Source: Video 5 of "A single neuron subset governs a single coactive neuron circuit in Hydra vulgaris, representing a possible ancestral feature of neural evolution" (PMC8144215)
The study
The authors made transgenic Hydra (strain AEP) expressing the calcium sensor GCaMP6s in neurons that express one of the Hym-176 neuropeptide gene paralogs, and filmed living polyps to ask what each neuron subset does.

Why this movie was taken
It is the high-magnification view accompanying whole-subset movies. It shows Hym-176A, Hym-176B or Hym-176D lines, apparently as successive clips; the last frame is labelled HYM-176D, the first has no label, so the clip order before the end is not certain. The Hym-176B line marks neurons in the body column; the A and D lines mark neurons in the peduncle (foot region). Greyscale is GCaMP fluorescence, brighter when calcium rises. Animals were held between two glass slides with a 0.1 mm spacer, under a fluorescence dissecting microscope. Recordings in the study were made at 30 ms per frame; this movie plays at 4x real time, and many file frames are repeats. No clock or scale bar is visible in the frames supplied; no drug treatment is mentioned.

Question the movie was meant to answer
What do the labelled neurons look like close up, how are they arranged, and how does the calcium signal in each cell change over time?

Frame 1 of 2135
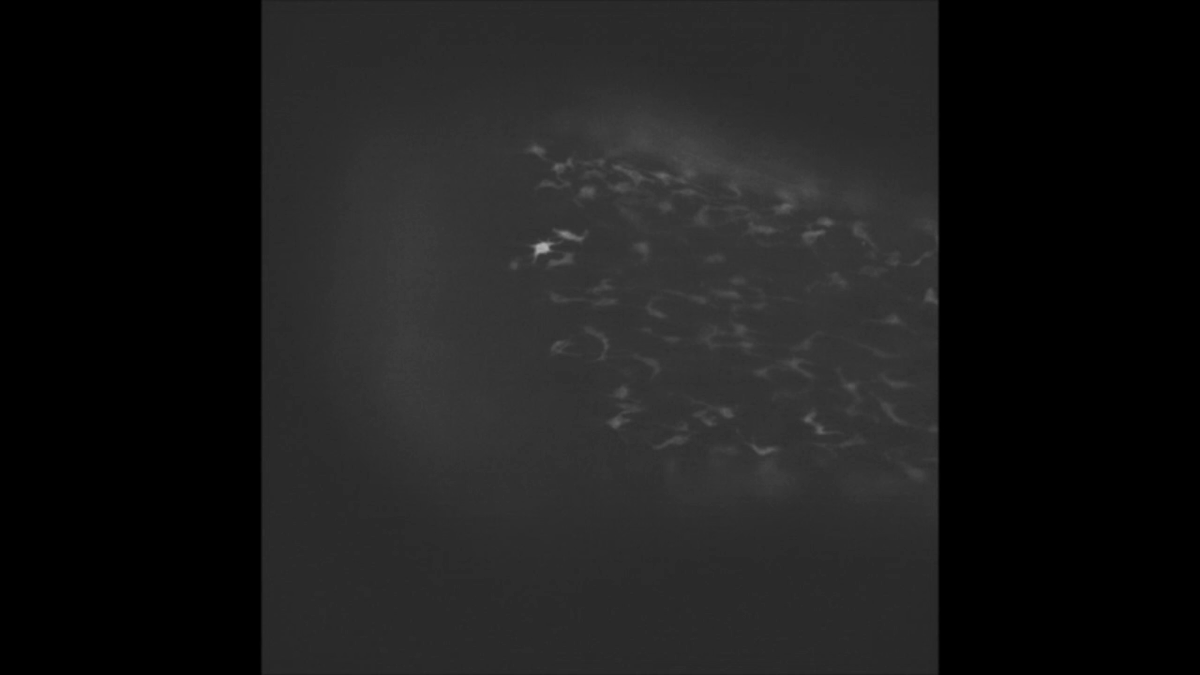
Hydra has no brain. Its neurons form diffuse nets among epitheliomuscular cells, whose contractile processes run lengthwise in the ectoderm and circularly in the endoderm. Firing lets calcium into a neuron, so GCaMP6s, made only in cells expressing one Hym-176 paralog, should brighten with activity. In other work, Hym-176 peptide makes ectodermal muscle contract, particularly in the peduncle, so such neurons are candidates for driving shortening or foot movements. The movie asks whether cells of a subset fire independently or together.

Here dozens of small neurons lie spread through the body wall, with angular or spindle-shaped somata and two or more short neurites, many running roughly along the body axis. This looks like a net of ganglion cells with no central cluster, although thin connections may be too dim to see. The population stops at a clear boundary, beyond which only diffuse haze remains. That could be the peduncle meeting the basal disc, which would suggest the A or D line, but the clip is unlabelled.

Most neurons share a similar low signal, so the net is probably between bursts. One star-shaped cell at the boundary is much brighter; it may be firing alone or simply hold more sensor, which a single frame cannot settle.

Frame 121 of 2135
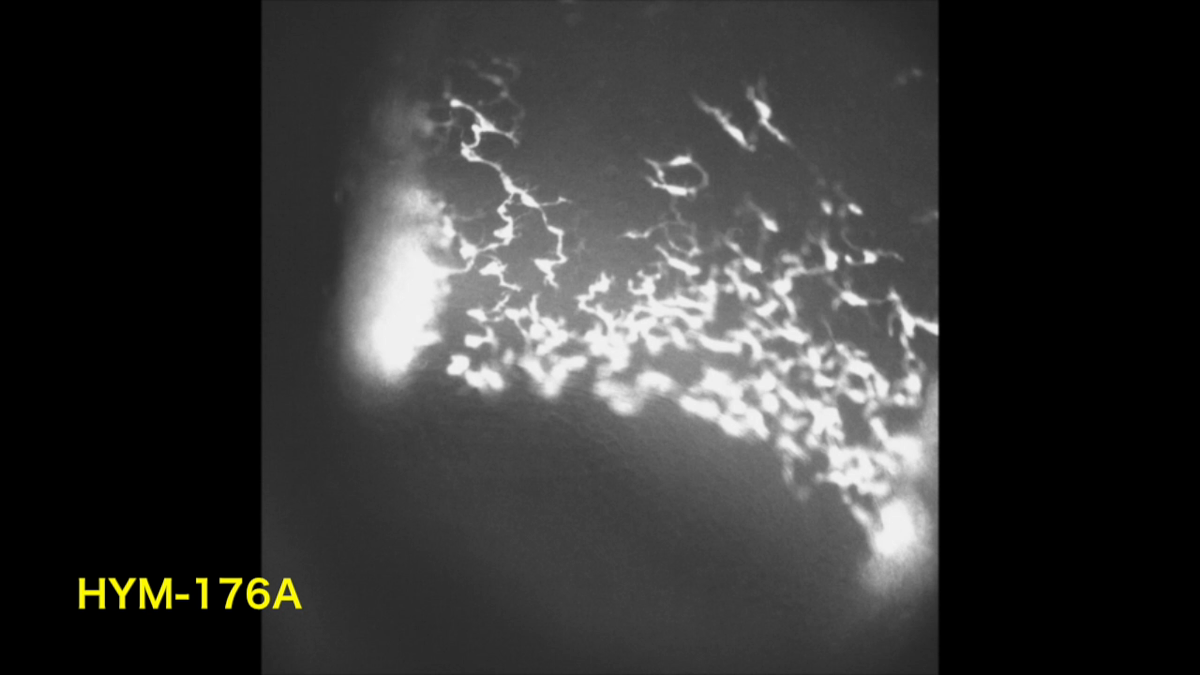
The Hym-176A net has gone from local to collective firing, and the foot is pulled strongly once it does. The clip is now labelled, which supports reading the unlabelled zone beyond the neurons as the basal disc. The star-shaped cell at that boundary was probably active rather than just rich in sensor, because it and a few immediate neighbours brightened step by step while the rest stayed dim. Nearly every neuron then rose between two closely spaced frames, too fast here to show whether excitation spread from that edge or to prove that this cell started it.

Calcium fills the neurites, revealing chains and meshes of touching cells, a plausible route for synchrony. The net does not fire just once. Its signal sags, then jumps again across the net as the foot nears the edge of view, and once more by the end, so this is a train of shared pulses. The foot moves fastest after the first rise, slows as calcium falls, and speeds up again with the next pulse, as expected if each pulse renews epitheliomuscular tension. Peptide could mediate this, but fast transmitters or other motor circuits could contribute. The foot then returns in large, almost rigid steps along one line with a separate piece of tissue, so the operator probably recentred it.

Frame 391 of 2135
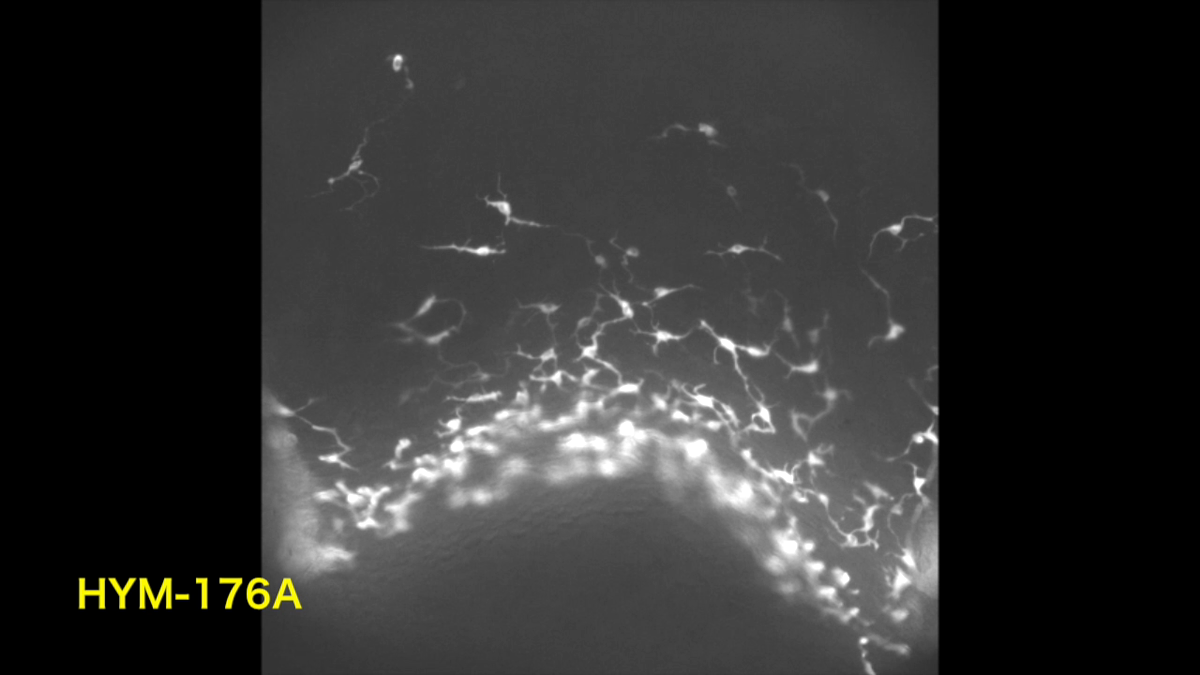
The Hym-176A net keeps firing collective pulses, sinks to lower calcium, and then fires again, so its burst is a train rather than one event. After a quick fall, nearly all neurons in view rebrighten together three times, their neurites refilling each time; each rise is sudden and each fall gradual, as sensor unbinding and calcium clearance would give. Cells seen edge-on at the sides share these changes.

Each of the three pulses is accompanied by a new pull of the foot toward the body, fast at first and slowing before the next. That pulse-by-pulse match is what repeated contraction of longitudinal ectodermal muscle should produce, though a shared input could drive both nerve and muscle. The foot's sudden return afterward is almost rigid and along one line, so the operator probably moved the stage.

The net then opens and reaches its lowest signal, its fine neurites still linking neighbouring somata, which supports a real meshwork rather than saturation glare. This relaxation ends with two new net-wide rises in quick succession and a weaker one later. Sharp, scattered neurons brighten along with the blurred basal band, so this is renewed firing rather than overlap. The net draws together again as it begins, and calcium is still raised at the end.

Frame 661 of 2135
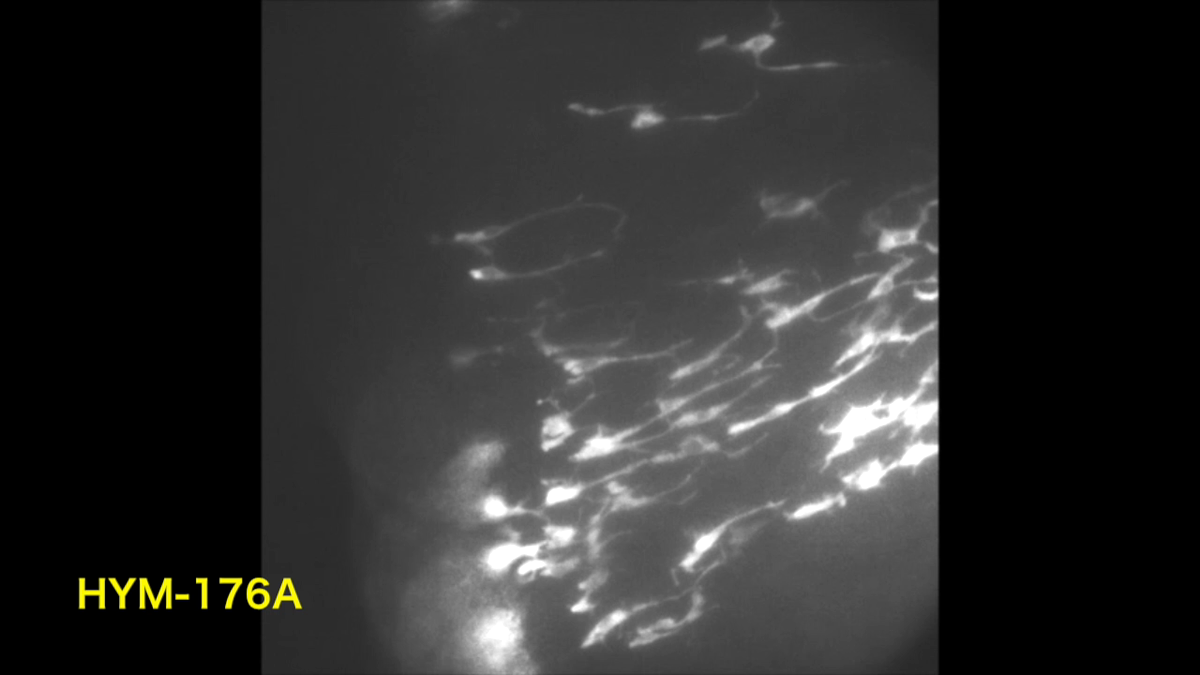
The Hym-176A net first loses calcium from the renewed firing, with two more shared rises on the way down: one small but clear pulse partway and another just as this view ends. The tissue hardly moves and most cells stay in focus, so these are changes in calcium rather than focus.

The film then jumps to a new stretch of recording from the same line, with the wall lying the other way round and the neurons nearly dark. The sudden loss of signal is an edit, too quick for sensor decay, so the foot's change of posture is not a movement. Here the net is at rest, and its next activation is seen from the start: every neuron in view, sharp or blurred, lights up between two closely spaced frames with the tissue in place, so firing precedes clear movement.

The signal decays to a low level and jumps again, after which the foot is pulled out of view. It comes back in large rigid steps, probably through recentring of the stage, while further pulses hold calcium near saturation. Between them the foot slides toward the body, slowing steadily, which again suits pulse-driven contraction. Neurons near the disc now appear as near-parallel strands, but this is another face of the wall, so the pattern cannot be read as stretching of the earlier mesh.

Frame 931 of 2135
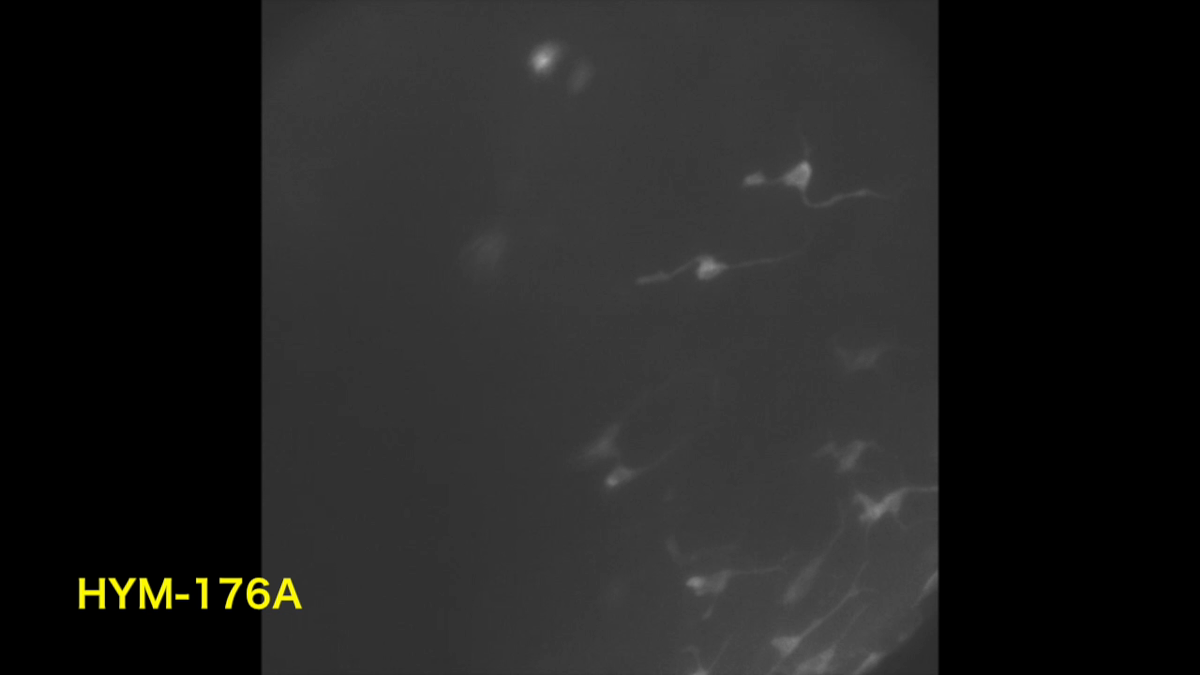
The Hym-176A net fires a train of about eight collective pulses that slows and fades as the burst ends. Each time, neurons that stay sharp, including the two solitary ones, brighten together between closely spaced frames and then dim slowly. The gaps lengthen from about 24 to 32 file frames early on to about 36 to 44 late, and each peak is usually lower than the last, so calcium falls because firing thins out and the cells clear it between spikes. This drawn-out fall is therefore a property of the net's rhythm rather than of focus. The most intense neurons stay bright longest, through either more activity or more sensor.

Early in the train the foot still creeps toward the body, slowing. A sudden rigid shift of the whole wall along one line is probably the operator's. Later, as the pulses space out, the foot moves steadily away from the body and the basal region leaves view, as expected if longitudinal muscle relaxes when pulses no longer renew its tension. The solitary neurons and the pair nearer the foot turn around one another but keep nearly the same spacing, so this patch of wall is mainly carried along, not stretched. Relaxation elsewhere, sliding or another circuit could move it.

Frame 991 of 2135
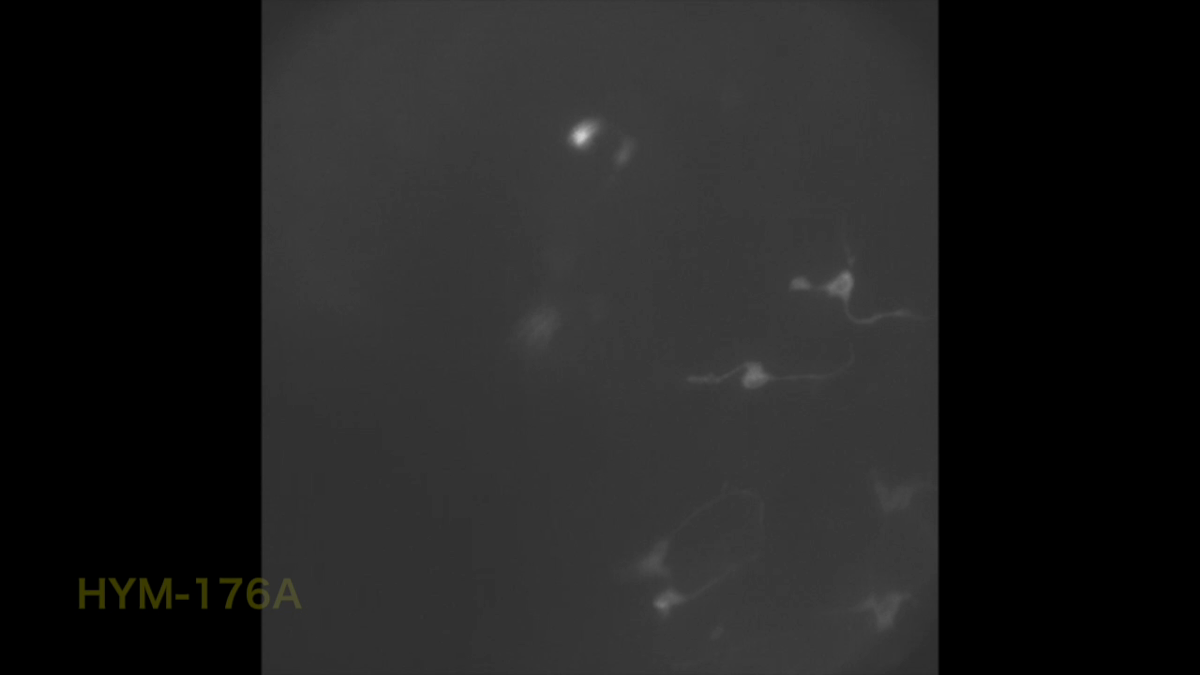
The Hym-176A net is nearly at rest but still fires two weak collective pulses while the peduncle wall slowly slides on. Twice, all neurons in view gain about a fifth to a quarter between closely spaced frames while keeping the same focus, then fade. The spacing, about 40 file frames, continues the slowing rhythm of the dying burst, so calcium is low here because pulses are few and small rather than because the net is silent.

A thin neurite arching between the two paired neurons brightens with both pulses and nearly vanishes between them. Calcium, not just focus, reveals it, and it shows that long, fine processes bridge neighbours.

The whole patch moves steadily away from the body, with no visible jump at either pulse. Cells nearer the foot on one flank draw away from the solitary pair by roughly a tenth, whereas the paired neurons on the other flank recede by only a few percent, and the solitary neurons keep their spacing. Probably the longitudinal muscle processes are relaxing between weak pulses, or endodermal circular muscle is squeezing the tube longer, but a curved wall turning into view could give such an uneven stretch. The clip ends just after the second pulse.

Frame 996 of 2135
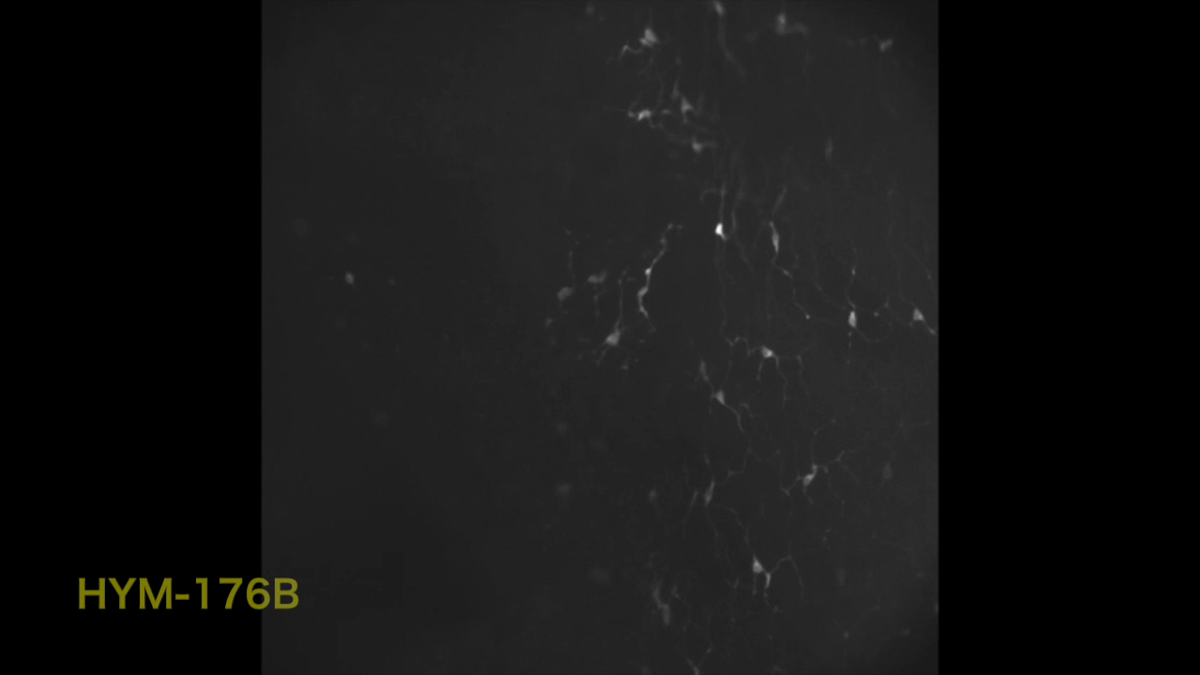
The movie now moves to a different animal and neuron subset, the Hym-176B cells of the body column, so nothing between these two frames is a response of the Hym-176A net. Small, well-separated somata, spindle-shaped or angular, send out two or more thin neurites. Many of these branch and run far enough to approach neighbouring cells, forming an open mesh. Such long links would suit a net that carries signals along the column with few neurons, though overlap in one focal plane does not prove synapses. No sharp basal boundary is visible, as expected for cells above the foot.

Most neurons carry a modest signal, and one compact soma is much brighter. It could be firing alone, hold more sensor, or simply lie in better focus. In other work, ectodermal body-column neurons fire together during contraction bursts, so the test is whether these cells brighten as one. Brightness cannot be compared across the two clips, since sensor level and exposure may differ.

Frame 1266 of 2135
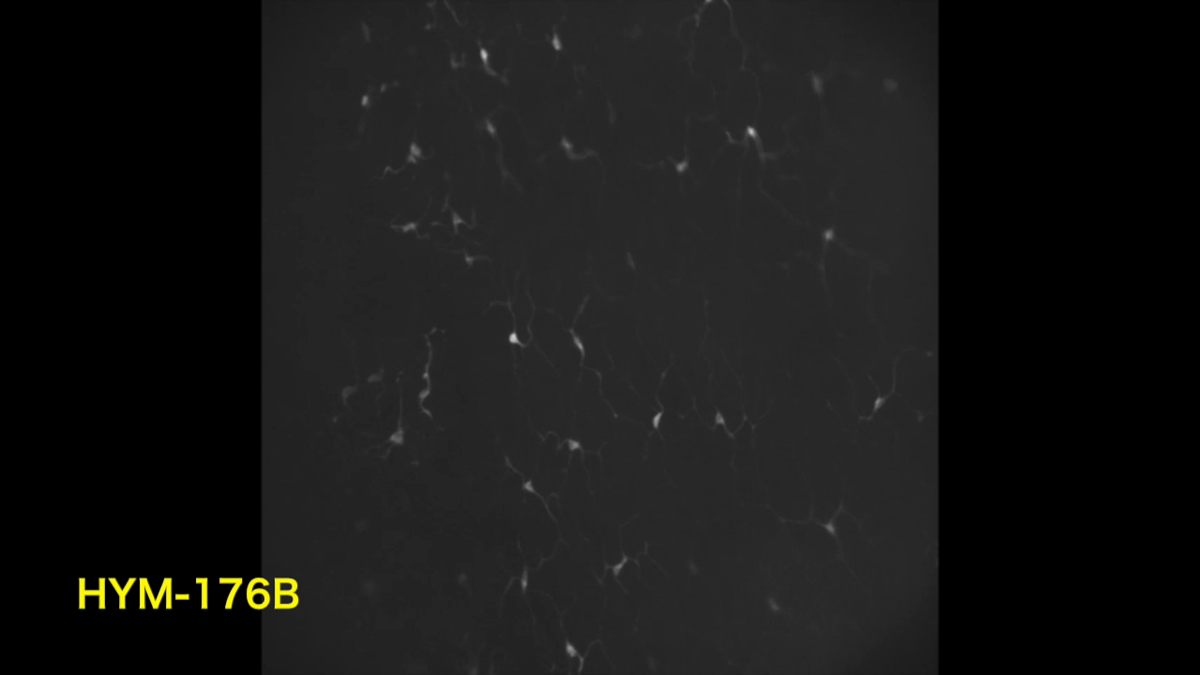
The Hym-176B net fires repeated collective pulses while the body column shortens, then partly relaxes as the pulses space out. Six times in this interval, every neuron followed brightens by about a sixth to a quarter between closely spaced frames and then dims slowly. Fine neurites emerge with each pulse as a continuous mesh between somata, and somata already sharp brighten too, so this is calcium rather than refocusing. The first pulses come about 55 file frames apart; then three follow at gaps of about 20 and their signals add to the highest calcium, as expected of a slow sensor.

Through this run neurons draw closer by roughly an eighth along the direction of the long neurites, probably the body axis, and spread by about a quarter across it. That is what contraction of the longitudinal ectodermal muscle processes should do. The shortening is already under way at the start and most of it precedes the closest pulses, so this does not show that these neurons start the contraction.

The wall then re-lengthens although two more pulses follow, about 40 to 50 frames apart, so widely spaced firing does not sustain full shortening. The final sideways slides are rigid steps, probably stage movement, and calcium is low again by the end. The compact bright soma stays prominent throughout, so it probably holds more sensor.

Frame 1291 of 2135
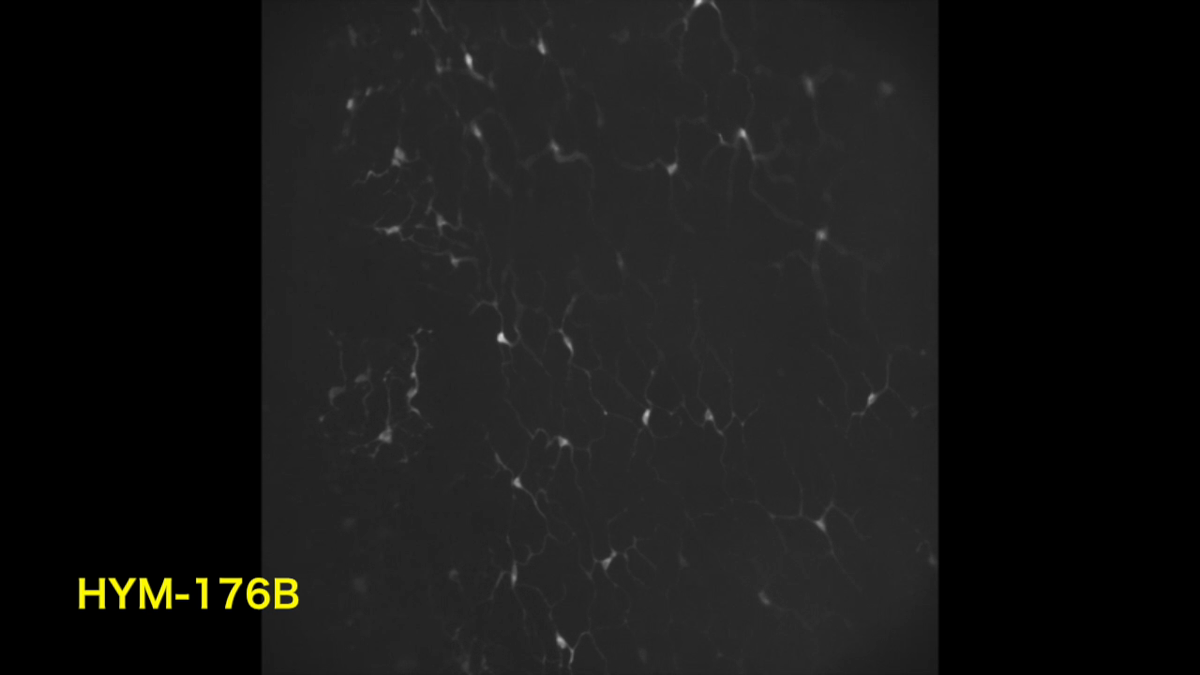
The Hym-176B net fires together again, in a new calcium rise after a short quiet spell. Signal stays low while the wall drifts sideways. Then, between two closely spaced frames, neurites light up across the whole field and the mesh between somata reappears, with no leading cell at this sampling. Blurred cells and sharp ones brighten together without changing focus, so this is calcium rather than refocusing.

The neurites gain more than the somata, probably because thin processes have much membrane for their volume and start nearly dark. The compact bright soma changes little, again suggesting it simply holds more sensor. The signal soon eases, but neurites stay lit at the end, as expected for a slow sensor after a spike or brief train.

Neurons draw together by only about 2% along the presumed body axis and spread similarly across it. That fits weak longitudinal contraction, but is small enough for tilt or drift to contribute, and the order of muscle and nerve activity is unresolved.

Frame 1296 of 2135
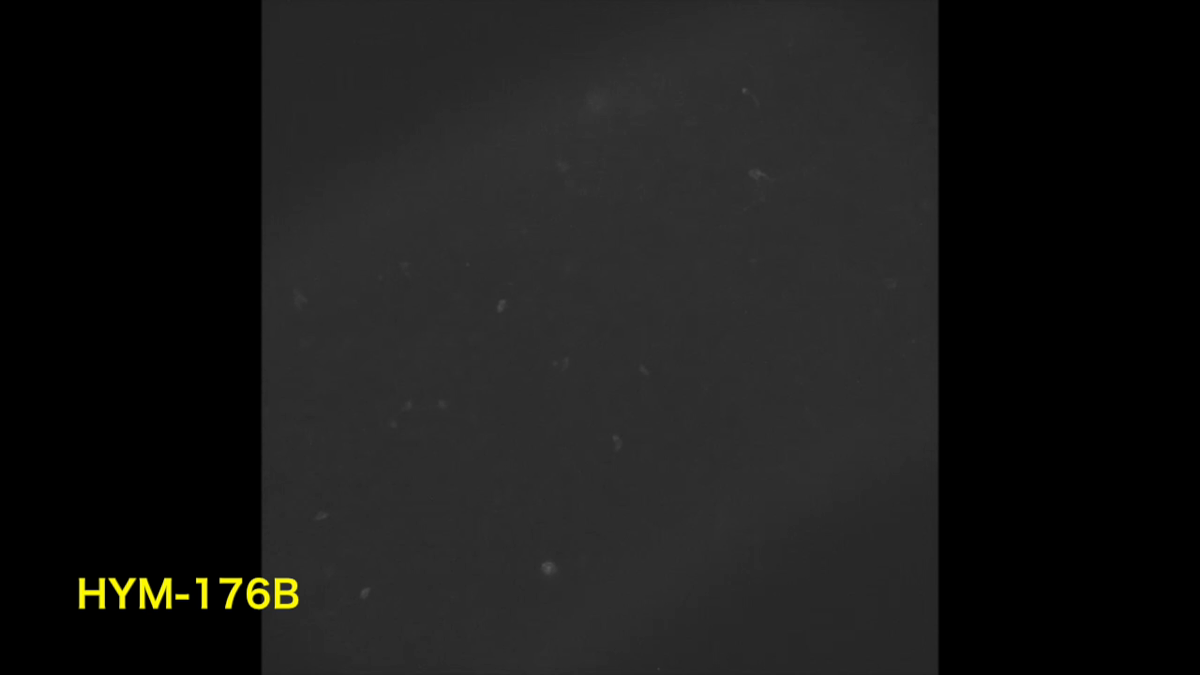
The Hym-176B net was still losing calcium when its recording ended: somata and neurites dimmed slightly together, with fine neurites fading most clearly and the cells staying in place. That suits recovery from a brief shared event. The movie then cuts to another view, so the abrupt loss of the mesh is not neurons shutting down or the wall moving away.

In the new view the label still reads Hym-176B, and small, faint somata lie scattered across a hazy diagonal band that is probably the body column. No basal boundary is visible, which also fits a column subset, though a label carried over from the previous clip cannot be excluded. A few cells show a short process, but no mesh links them. The net is probably at rest, with too little calcium to make thin neurites visible; weaker sensor expression, exposure or focus could also hide them. A collective rise in these same cells would tell these apart.

